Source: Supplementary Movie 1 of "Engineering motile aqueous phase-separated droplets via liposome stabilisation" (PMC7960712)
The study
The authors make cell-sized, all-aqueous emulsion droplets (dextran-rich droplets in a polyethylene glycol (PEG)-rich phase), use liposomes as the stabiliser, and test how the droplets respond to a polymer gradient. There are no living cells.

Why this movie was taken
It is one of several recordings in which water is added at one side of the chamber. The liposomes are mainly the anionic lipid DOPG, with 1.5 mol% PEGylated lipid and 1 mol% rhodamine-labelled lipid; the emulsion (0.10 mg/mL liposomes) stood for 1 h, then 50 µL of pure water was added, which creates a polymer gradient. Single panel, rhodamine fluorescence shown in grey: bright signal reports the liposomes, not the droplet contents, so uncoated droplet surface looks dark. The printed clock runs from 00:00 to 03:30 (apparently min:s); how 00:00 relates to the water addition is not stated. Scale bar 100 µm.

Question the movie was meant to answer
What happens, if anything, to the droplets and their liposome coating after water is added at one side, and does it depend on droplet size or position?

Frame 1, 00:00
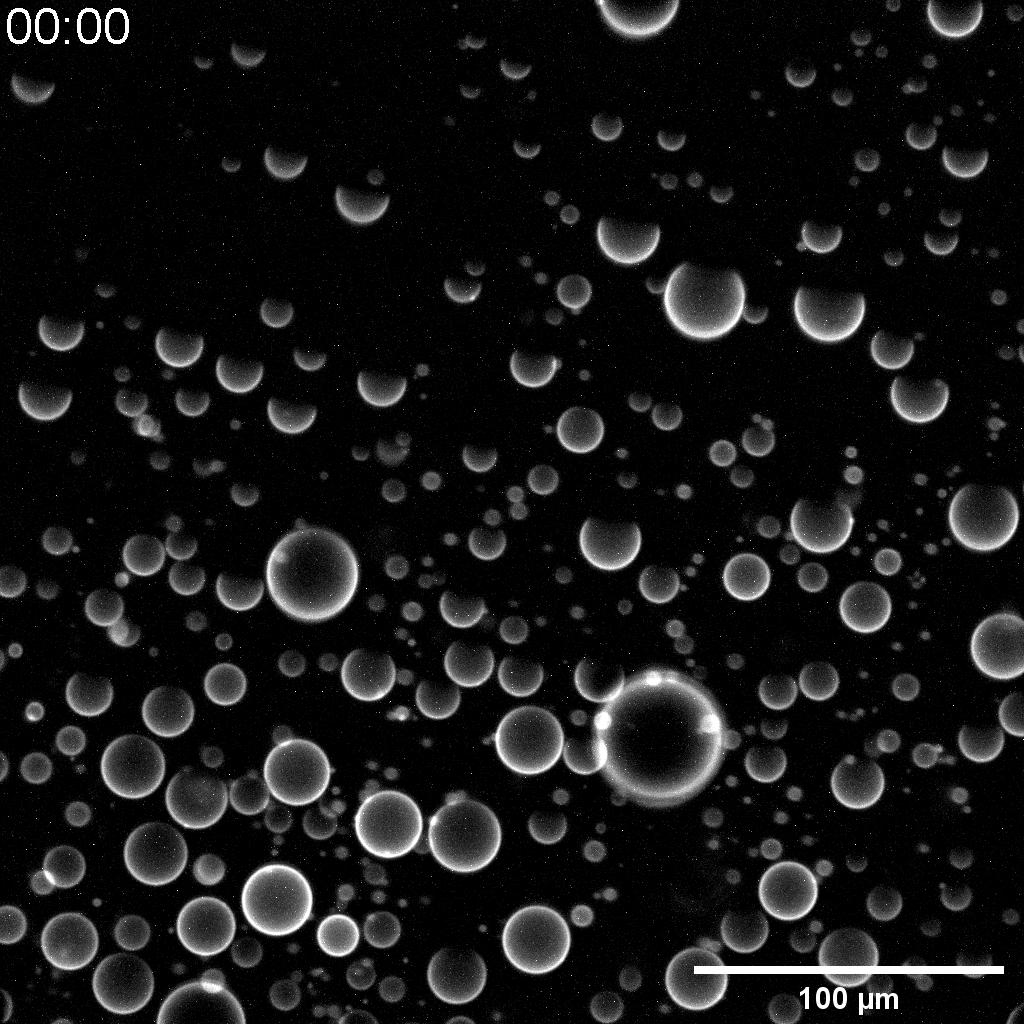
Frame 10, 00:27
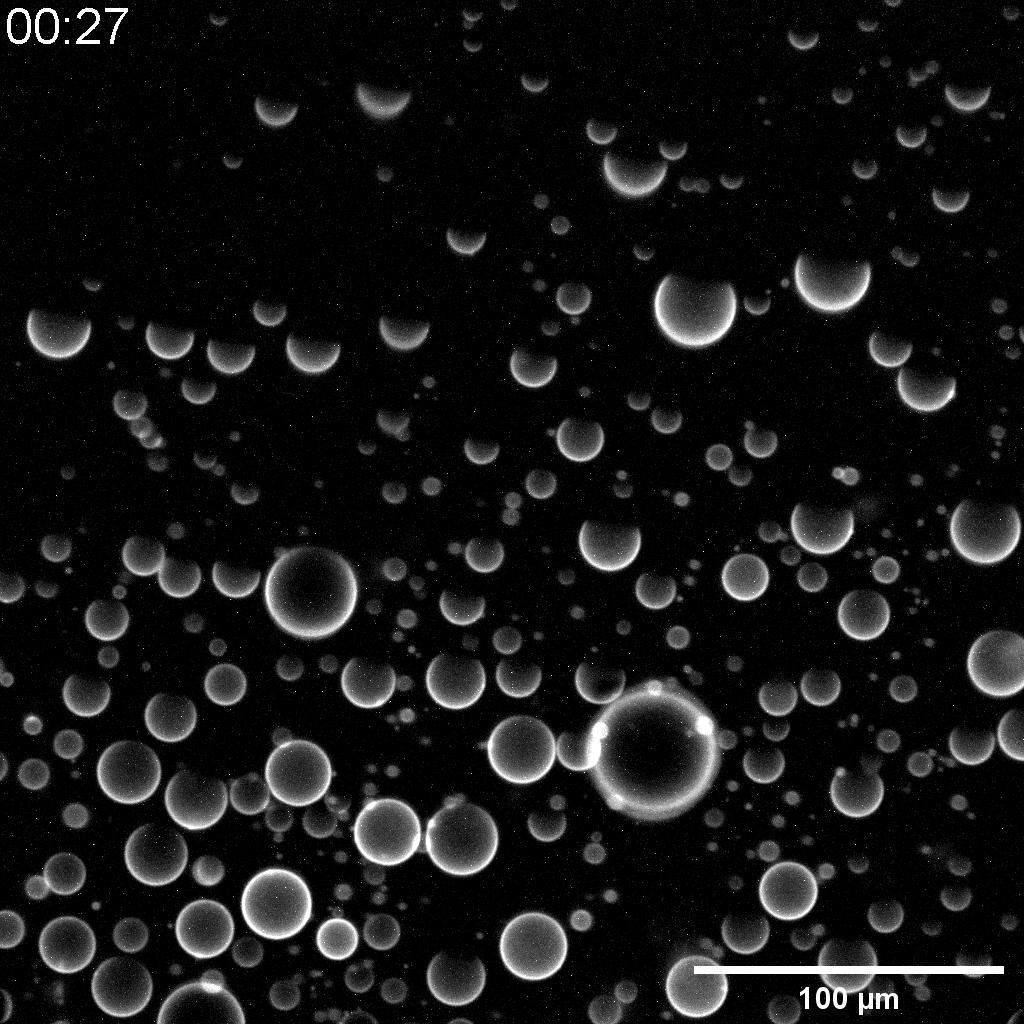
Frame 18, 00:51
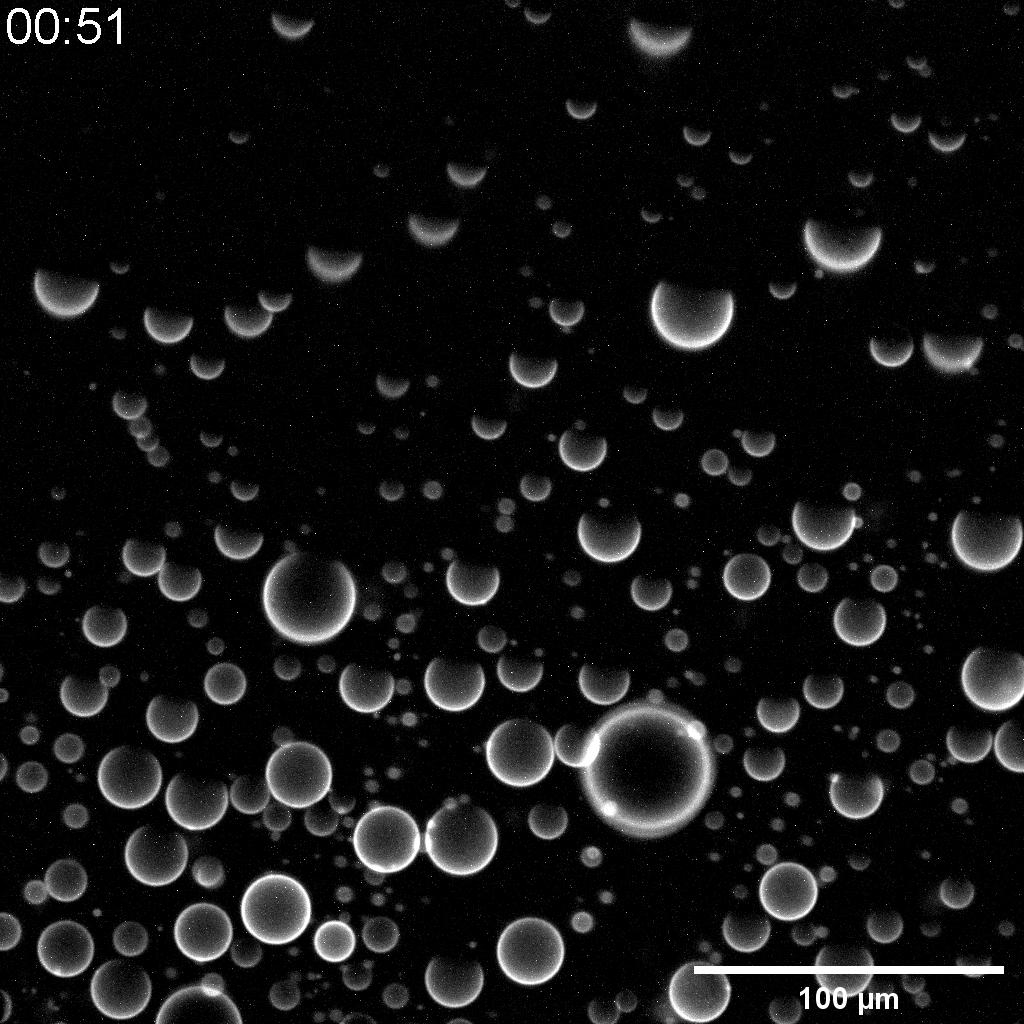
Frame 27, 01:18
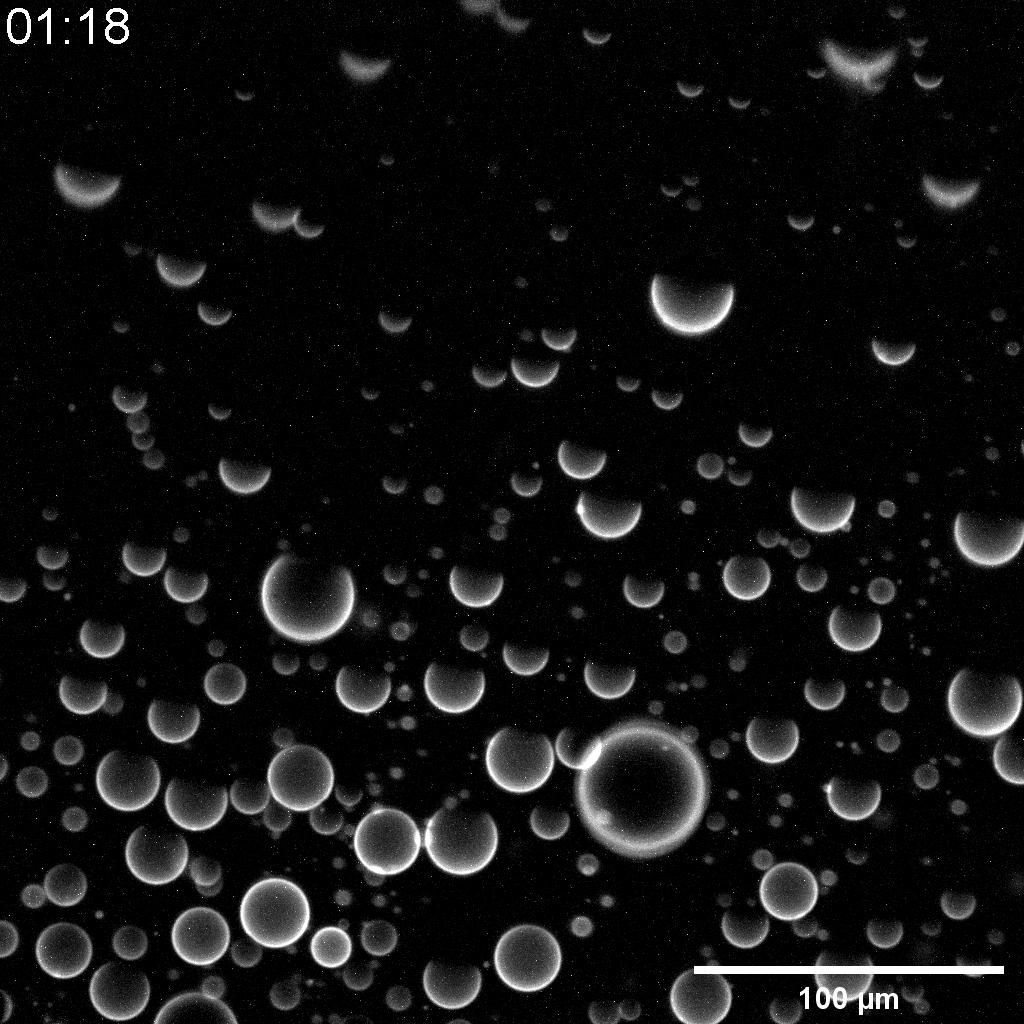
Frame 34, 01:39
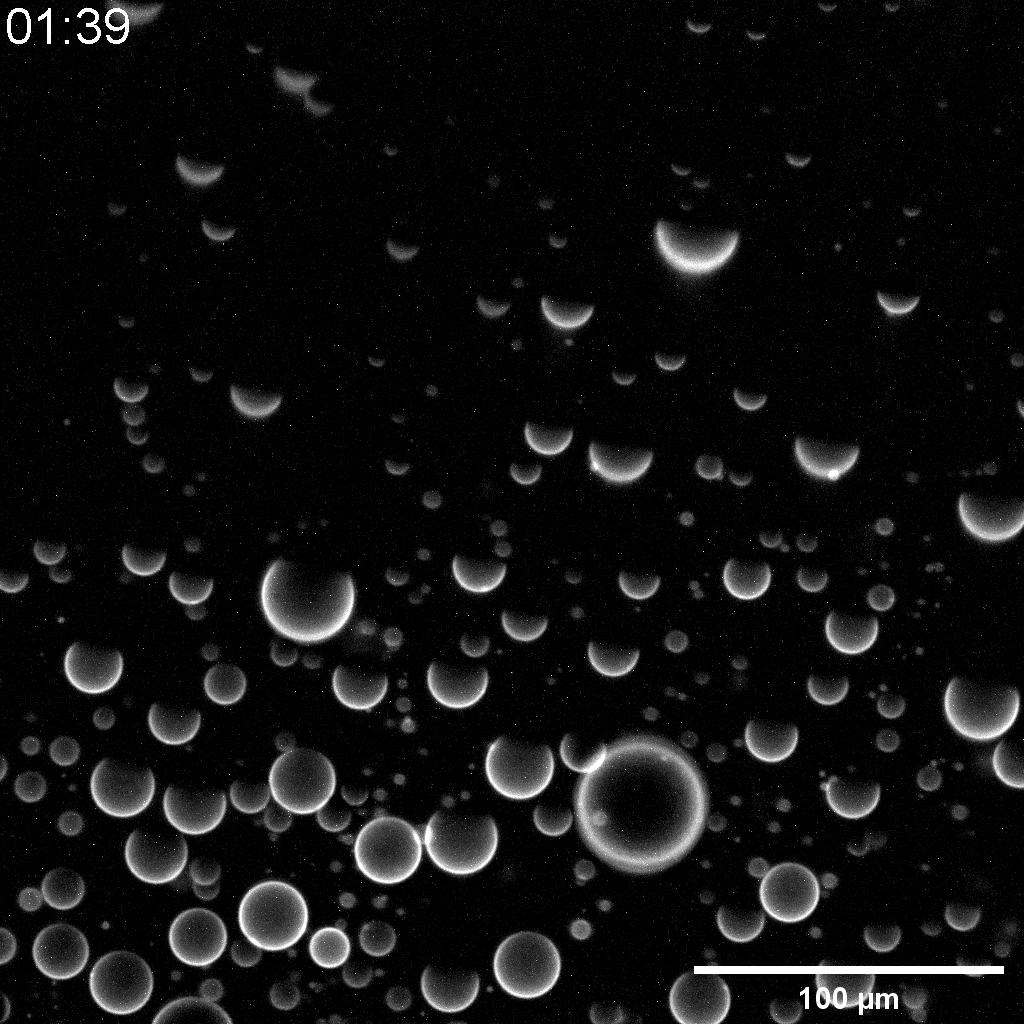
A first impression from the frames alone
A matched touching pair polarises more than a minute apart, and the brighter coat opens later, suggesting a yield-like coat threshold. Seen: the two droplets are similar in size, in contact, and at nearly the same distance along the field. The dimmer one shows a thinned water-facing side early and a clear bare pole by about frames 18-19. The brighter one is still a closed ring around frames 43-47 and opens only around frames 51-55. Other bright rings nearby (about 21 µm and 13 µm) also open late or not at all. Inference: with size and position nearly matched, coat density is the leading variable. A dense, crowded liposome layer may resist compression until interfacial stress exceeds a threshold. The background does not predict such a threshold.

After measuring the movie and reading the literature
Brighter-coated droplets tend to open later; threshold unproven
In one recording of droplets in a water gradient, those that started with a brighter liposome coat usually bared their water-facing side later, but the bright coat thins gradually and the data do not show a sudden "give-way" threshold.

What is untested comes first. No z-stack, FRAP or liposome-concentration series exists for this recording, and the other water-addition movies start with droplets already open. The cause is therefore inferred.

When water is added at one side, surface flow sweeps each droplet's liposome coat to the rear. The first reader noticed that two touching droplets of similar size and position do not respond together. This is real. The dimmer, about 22 µm, bares its water-facing side by frame 20; the brighter, about 20 µm, by frame 48, some 84 s later. The abrupt focus change comes afterwards.

Does brightness go with delay more widely? Among 23 droplets that opened during the movie, the one with the brighter lateral rim opened later in 12 of 13 pairs matched for size and position, and in 20 of 27 with looser matching; pairs share droplets. Given position and size, the partial correlation is 0.72 for mean rim and 0.44 for lateral rim. Two results weaken this. Without the reported pair, the lateral relation is no longer significant (0.30, p=0.22, n=21). And how far a droplet had already polarised at frame 1 predicts its opening best (0.86), so history matters and mean brightness is partly circular. Brightness keeps a relation when that state is included (mean 0.53, lateral 0.48).

A yield threshold predicts that dense coats sit unchanged, then give way. In 15 droplets, the moment at which front intensity starts to fall was unrelated to brightness, as was its absolute loss rate, but both intervals are wide. In the pair, the fitted fall begins 12 s apart, and the bright coat thins steadily for some thirty frames before opening. Against this reading, the bright partner's asymmetry is flat over frames 1-13 while the dim one's already grows, and brighter fronts take longer to lose their first 15%. Yet one bright droplet rises from the start and one dim droplet stays flat, so early flatness does not follow brightness. The brightest fronts are clipped, and signal falls 1.12-1.31-fold by frame 45.

The simplest account is a continuously compressible layer: more coat, more opposing tension, longer to sweep clean, with starting state also contributing. The source paper reports the opposing gradient and that coated droplets start later than bare ones (Fig 5). What is left as new is the graded comparison among droplets of one emulsion, in one movie. Jammed layers that hold still until they unjam are known elsewhere, but are not demonstrated here. A decisive test is unsaturated z-stacks begun before water addition, at several liposome concentrations.

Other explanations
1. Yield or jamming threshold: about 15%. For: bright partner and the brightest 21 µm ring show flat asymmetry in frames 1-13; a bright 11.6 µm droplet stays closed through frame 74. Against: no later breakpoint in bright coats (n=15, weak power); gradual thinning; bright droplet 31 rises from the start (0.0090±0.0021 per frame) and dim droplet 2 is flat early (0.0018±0.0025), so early flatness does not track brightness. The brightest fronts are clipped and the 11.6 µm droplet is small.
2. Earlier history or starting state: substantial contributor. Initial front/rear ratio predicts opening best (partial 0.86), and the water-addition time is unknown. Against it as the whole: brightness keeps a partial relation given that ratio (mean 0.53, lateral 0.48). As main cause about 15%.
3. Local gradient, neighbours or contact patch: about 8%. The dim droplet is nearer the 40 µm droplet and a same-size neighbour. Not excluded for one pair.
4. Size (22 vs 20 µm): larger opens earlier (partial rho -0.51 given mean rim and position), but a 10% difference is small (inference). Contributor only.
5. Focus, clipping or display: about 2% for the order of opening, which is seen directly; clipping does limit the shape-of-onset test.

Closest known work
Nearest opened: PMC7960712 (source): coated vs uncoated droplets show the coat delays motion through an opposing gradient. Left as new: the graded, droplet-to-droplet relation between coat brightness and opening time within one emulsion (one movie).
PMC13624651 (opened by passages): particle-capped drops under laser heating; low coverage allows Marangoni flow, a jammed layer is immobile until an unjamming front arrives. Same: coverage decides surface flow. Differs: other material and drive, and a clear stationary phase, which is not clearly shown here.
PMC5506933 (not opened; abstract): mechanics of particle-covered drops in electric fields. PMC9091213 (not opened; abstract): chemotactic Janus emulsion droplets, Janus by phase.
Stagnant-cap theory of surfactant-laden drops predicts that cap size follows surfactant amount and driving stress (established knowledge; searches 24, 32, 36 gave no paper on it to open).

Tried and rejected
First tracker used a capped score that saturated; replaced in a check. Two scripts failed and were rewritten. Interior front/rear asymmetry, tried as a clip-free measure, stays flat early in dim droplets as well (29, 2), so it cannot diagnose a threshold. Opening at ratio <0.5 gave the same direction with fewer events (mean rim partial 0.85, n=11). Movies 2 and 3 had too few closed droplets for a repeat. An earlier draft treated the null breakpoint as strong evidence against yield; bootstrap intervals show it is weak.

